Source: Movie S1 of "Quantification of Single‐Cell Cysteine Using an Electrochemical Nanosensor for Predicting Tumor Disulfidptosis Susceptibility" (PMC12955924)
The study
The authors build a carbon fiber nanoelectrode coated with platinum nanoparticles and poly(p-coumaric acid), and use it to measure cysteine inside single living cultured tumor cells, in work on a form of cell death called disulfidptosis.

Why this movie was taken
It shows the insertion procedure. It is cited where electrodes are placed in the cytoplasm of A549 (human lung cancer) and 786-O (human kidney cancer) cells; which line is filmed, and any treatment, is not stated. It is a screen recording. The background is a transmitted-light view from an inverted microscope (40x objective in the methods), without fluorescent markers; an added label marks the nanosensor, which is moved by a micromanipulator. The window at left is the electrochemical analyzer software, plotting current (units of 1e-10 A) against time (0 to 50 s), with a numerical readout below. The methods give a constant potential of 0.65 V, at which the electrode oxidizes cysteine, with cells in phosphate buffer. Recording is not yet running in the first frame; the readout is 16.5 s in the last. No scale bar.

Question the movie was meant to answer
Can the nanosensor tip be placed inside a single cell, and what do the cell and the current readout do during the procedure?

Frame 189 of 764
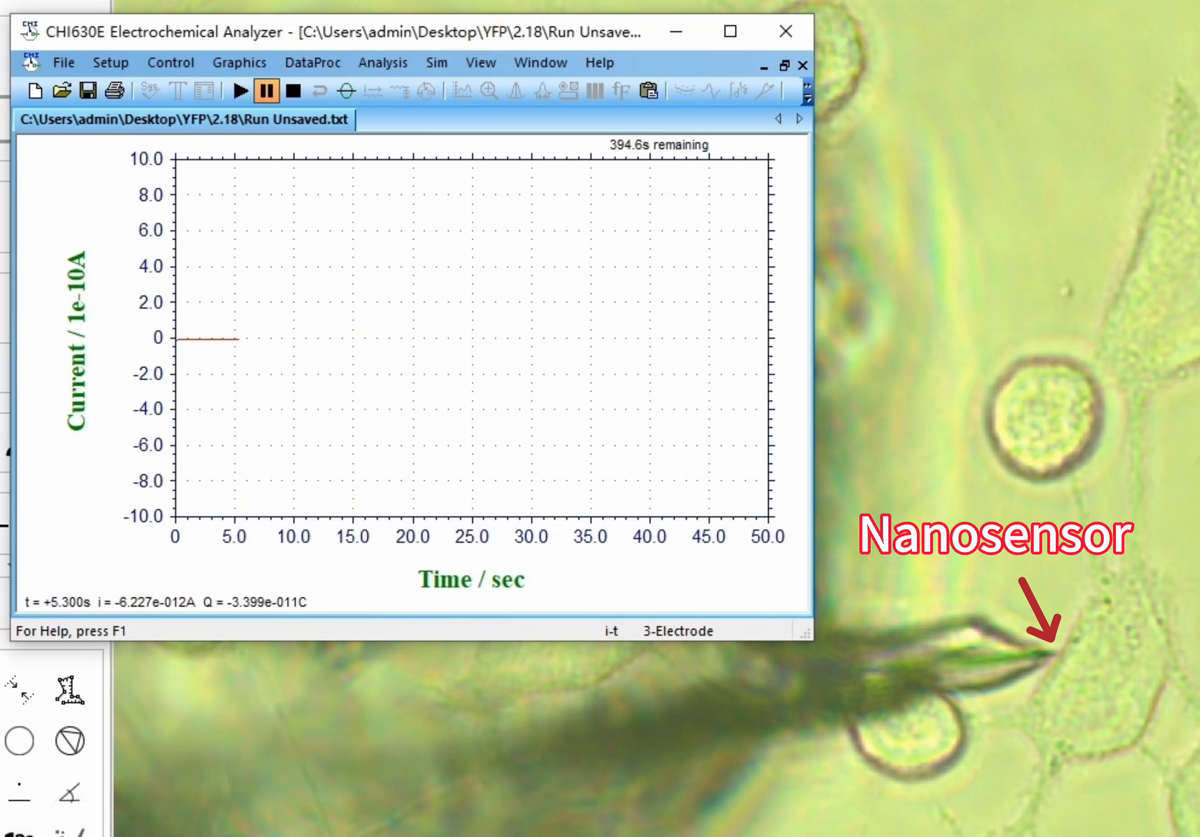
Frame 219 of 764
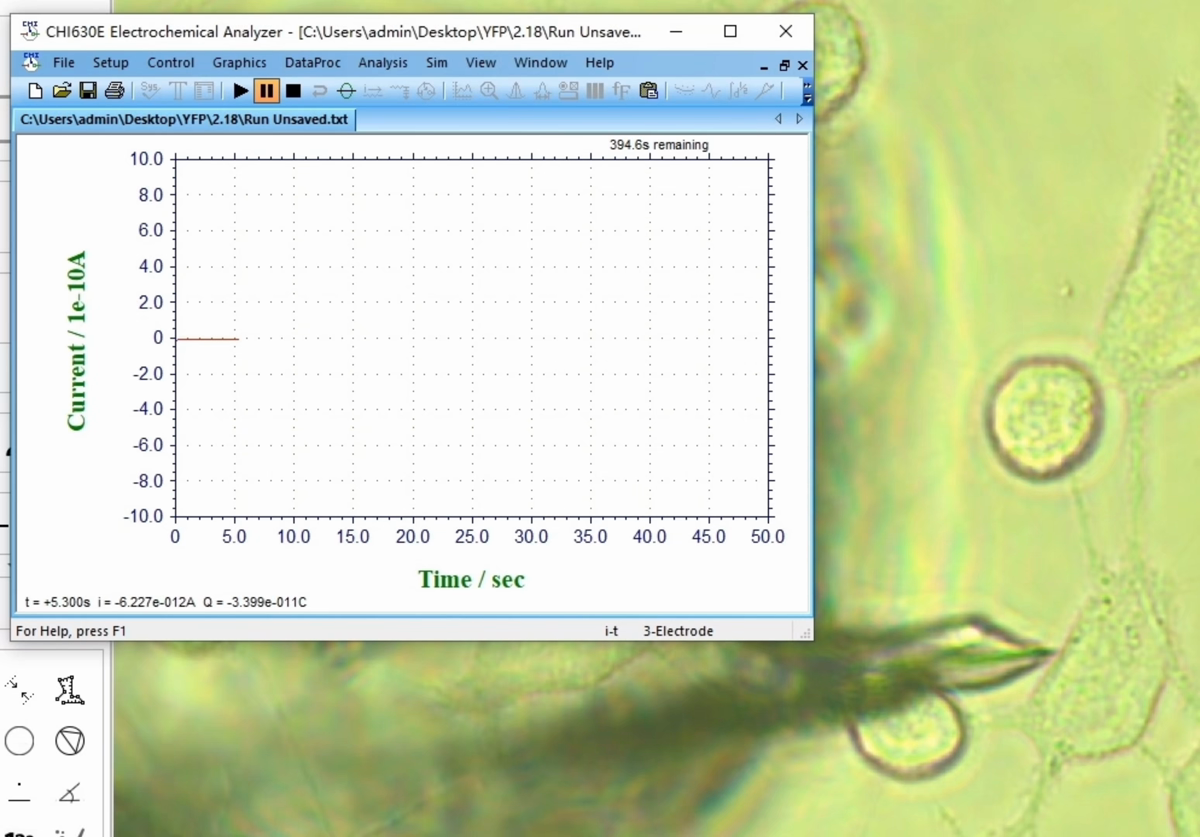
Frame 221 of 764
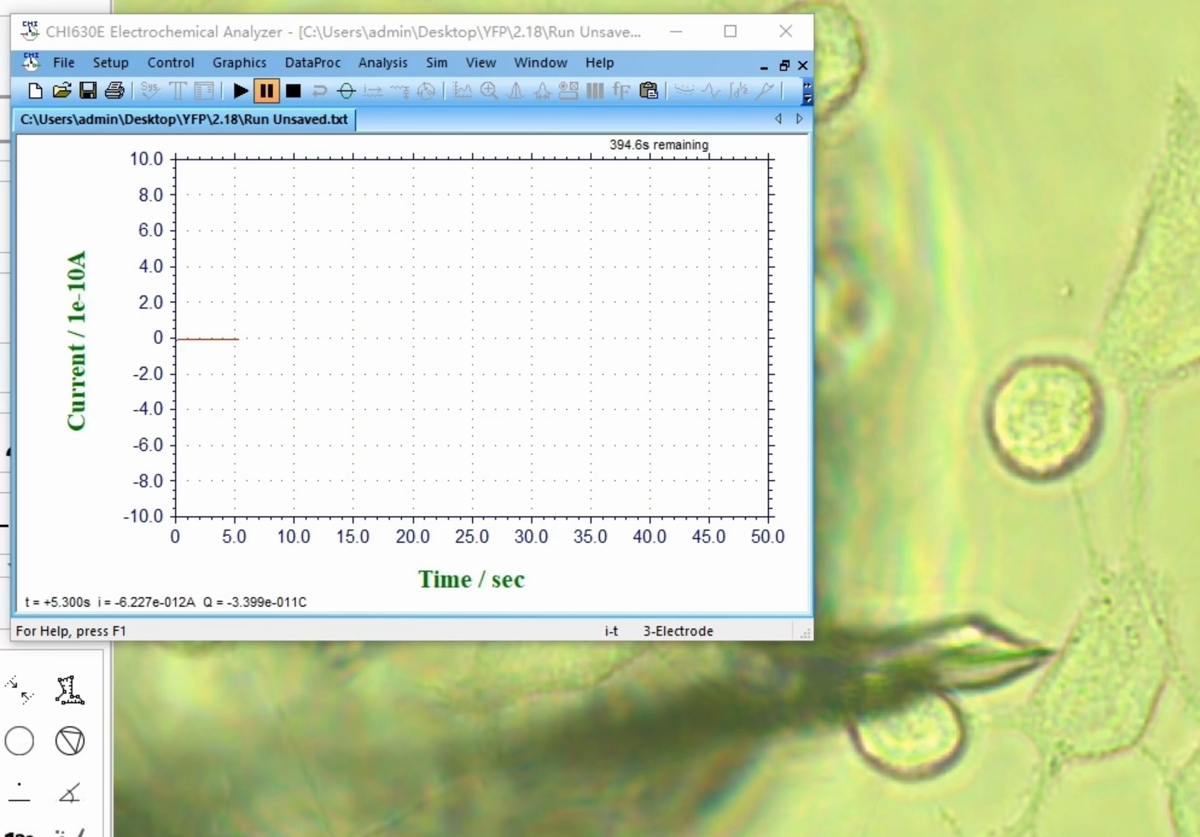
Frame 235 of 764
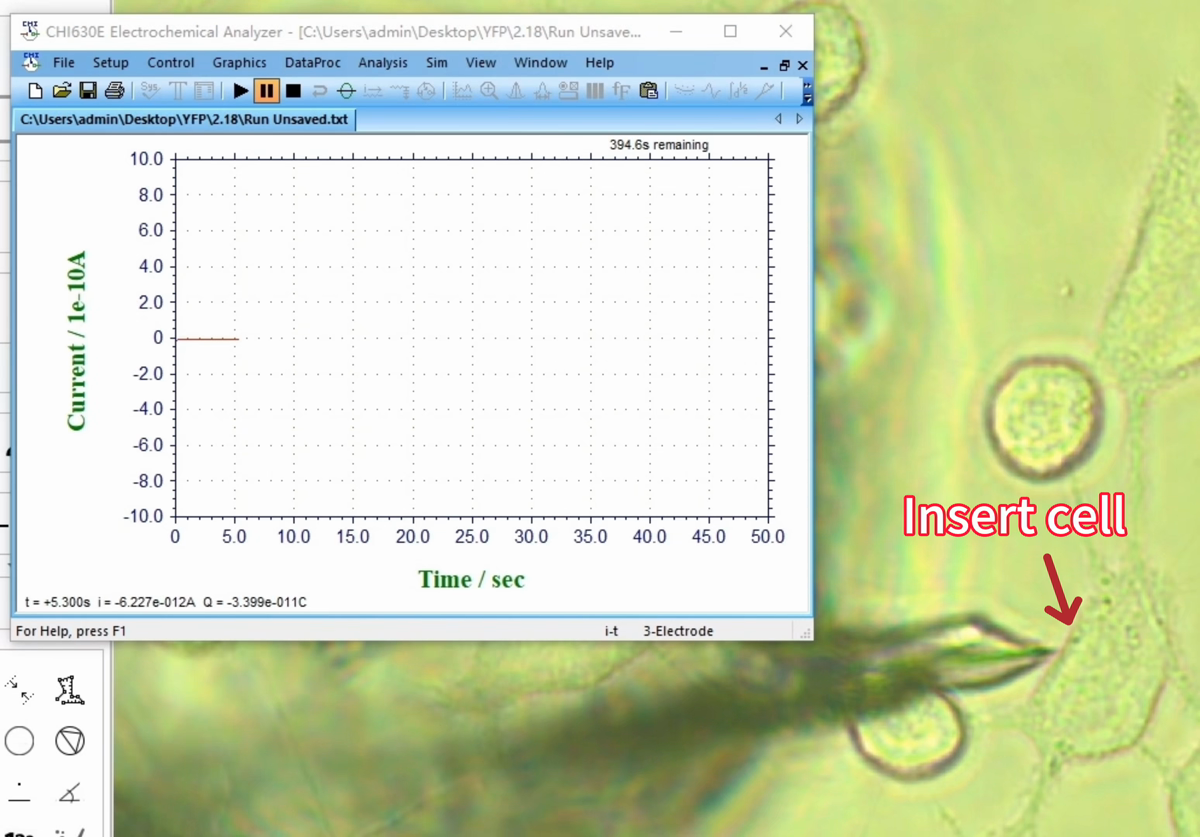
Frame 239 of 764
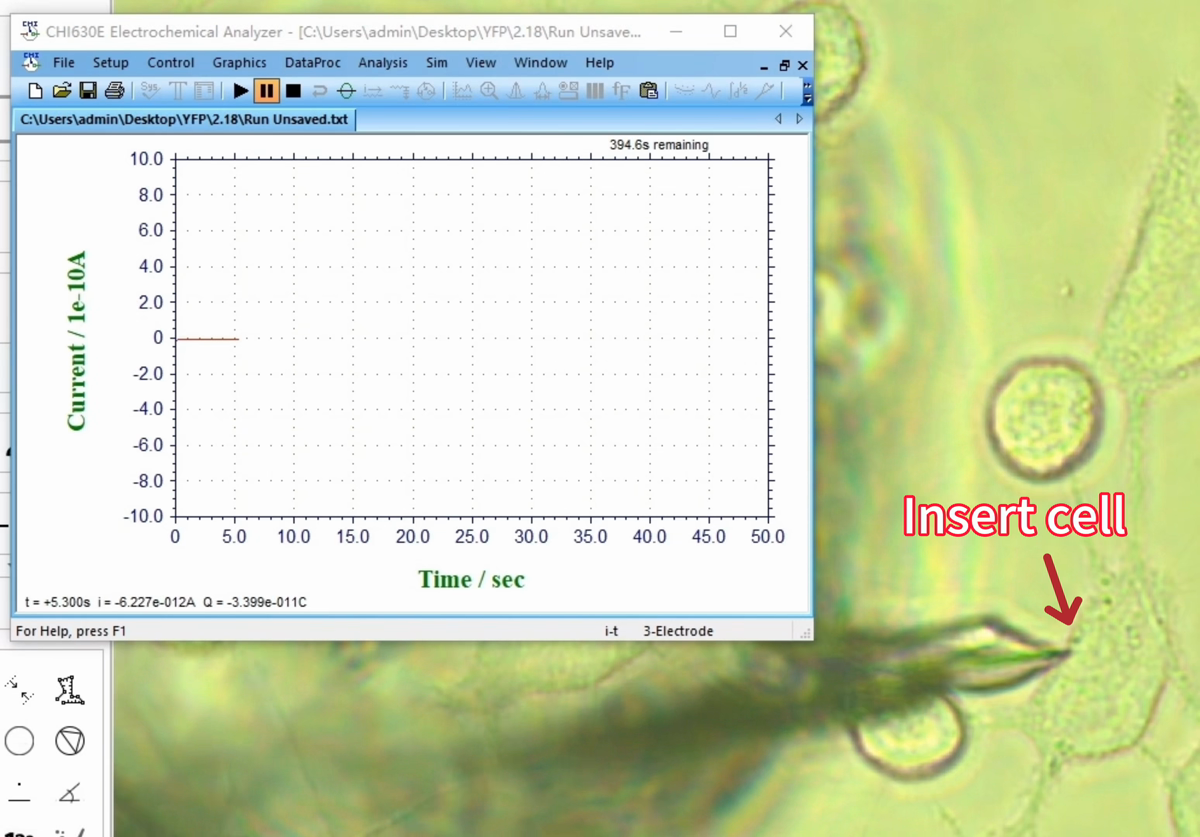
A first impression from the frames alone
The current reverses sign after the advance at a potential meant to oxidize cysteine. Seen: the readout is steady near -6.2 pA until the pause at 5.3 s. After the advance and restart it is positive from about 6 s to the end, reaching +4.6 pA, with the positive charge by 16.5 s outweighing all the earlier negative charge. The authors' 'Increasing current' label first appears on a single -14.7 pA sample, so the label fits the first sample and the later trace in opposite directions. Established knowledge: this type of analyzer lets the user choose either polarity, and cathodic-positive is a common setting. Inference: if positive means oxidation, the shift fits thiols arriving, but the negative extracellular baseline is then a net reduction or an offset. If negative means oxidation, contact with the cell removed anodic current and more, which thiol oxidation cannot do and surface coverage alone cannot do without an offset. The sign convention decides whether the movie supports the cysteine reading at all.

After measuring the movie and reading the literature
Sensor current crosses zero across an unrecorded insertion
In the one insertion filmed, the sensor's current goes from about -6 to about +4 trillionths of an ampere, but recording was paused while the tip moved in, so the change is most simply the paper's usual upward step on a negative background and cannot by itself be called cysteine.

Four decisive tests are missing from the movie and could not be run: the polarity setting, a blank, a restart without insertion, and a withdrawal. What follows is one recording of one insertion.

The movie was meant to show a cysteine sensor entering one living tumor cell while its current is read. The first reader noted a sign change, and the numbers confirm it (1 of 1). From 117 displayed values and skipped samples recovered from the running charge, the current is -6.20 pA (SD 0.12) before the pause. After restart it swings for 0.6 s, then stays positive, rising from +1.15 to +4.83 pA at 12.4 s and falling to +3.52 pA. Later charge (+37.9 pC) outweighs earlier charge (-34.0 pC). The label 'Increasing current' stays on while the current declines.

The timing matters more than the sign. The readout is frozen at 5.3 s while the tip advances (frames 235-251) and resumes about 5 s after the tip stops. The step joins two segments. The source says signals were seen immediately on insertion; this movie cannot show that. The first sample after restart, -14.7 pA, nearly equals the first of the run, -14.1 pA, so it is probably a start-up transient.

What does the sign mean? The paper draws cysteine oxidation and bath steps upward and ruthenium reduction downward. Its insertion traces go up in 34 of 34 cases, none with a zero line. The simplest account is an ordinary upward step on a background near -6 pA, about 75% likely. Against it, the run opens with a negative transient; if that is charging toward +0.65 V, negative would mean oxidation. Amplifier settling would also explain it.

The expected sign would still not establish cysteine. The shift of 7 to 11 pA fits 786-O cells, but it also fits the small step that remains in SLC7A11-knockout and cystine-starved cells. Restart alone is unlikely, since the first start never went positive, but may contribute: about 26 of 34 published steps carry a brief spike, while about 8 are clean. The larger steps in A549 controls than in knockouts support the cysteine reading elsewhere in the paper, not in this recording.

The nearest published trace opened, a platinized electrode entering HEK293 and LNCaP cells, rises on penetration and returns on retraction. The upward step is therefore ordinary and already plotted in the source. What is left is procedural: a negative baseline and an unrecorded insertion. A pause and restart beside the cell, at the same settings, would be the first check.

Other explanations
1. Restart or re-equilibration supplies part of the step (30 to 40% for a substantial share). For: the pause spans the insertion; first samples of 2 of 2 starts are nearly equal; 0.6 s of swinging follows; about 26 of 34 published traces also show a brief spike or dip at the step (my count by eye on low-resolution panels). Against: the first start settled to -6 pA and never went positive; about 8 of 34 published steps are clean; such spikes could also be mechanical disturbance at entry. Needs a restart without insertion; not available.
2. Cathodic-positive display, so anodic current fell (about 12 to 15%). For: sign of the opening transient; such a setting exists (background knowledge). Against: published directions, unless inverted in export. Would contradict thiol oxidation.
3. Other consequences of insertion: membrane potential shifting the effective electrode potential, surface coverage, other oxidizable molecules. Not excluded. For: a step remains in knockout and cystine-free cells. Against: it is smaller than in A549 controls. The paper reports a response to H2O2 and small ones to GSH and others (Fig 2e).
4. Reading error: rejected, since charge and current agree.
5. Tip over, not in, the cell: not excluded by the movie. The tip advances across the cell edge and the cell region shifts 1 to 3 pixels, which shows contact only.

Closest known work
Nearest: PMC5945642 (passages opened). Platinized carbon nanoelectrode at +800 mV in HEK293 and LNCaP cells: anodic current rises quickly on penetration, equilibrates slowly and returns to baseline on retraction. Same direction and general shape; differs in analyte (ROS) and in marking penetration and retraction on the trace.
PMC12955924 (source, opened): same upward step.
PMC11577004 (passages opened): Pt nanoprobe at 0.85 V; immediate increase in treated HeLa cells, negligible in untreated, none on merely deforming an embryo. It has controls missing from this movie.
PMC9494721 (passages opened): amino acid additions including cysteine gave a transient overshoot on Pt in a bath test; not intracellular.
Left as new: no biology; only that in this one recording the baseline is negative and the insertion falls in a recording gap. Searches found no paper on this; the other hits were seen as titles and openings only.

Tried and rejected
Readout misread or edited: rejected for the numbers by charge bookkeeping; editing of the paused stretch cannot be excluded. Movie trace identical to a published one: compared by eye with 786-O -Glc (Fig 3g) and EV (Fig 4f); similar length, different amplitudes and shape, not claimed. The -14.7 pA sample as a biological response: judged unlikely, as the run also began at -14.1 pA. Identifying the line as 786-O from step size: dropped, because knockout and starved A549 cells give similar sizes. Sub-pixel tracking of the tool was unreliable (vertical registration wandered when the tool looks still), so only the timing of motion is used.

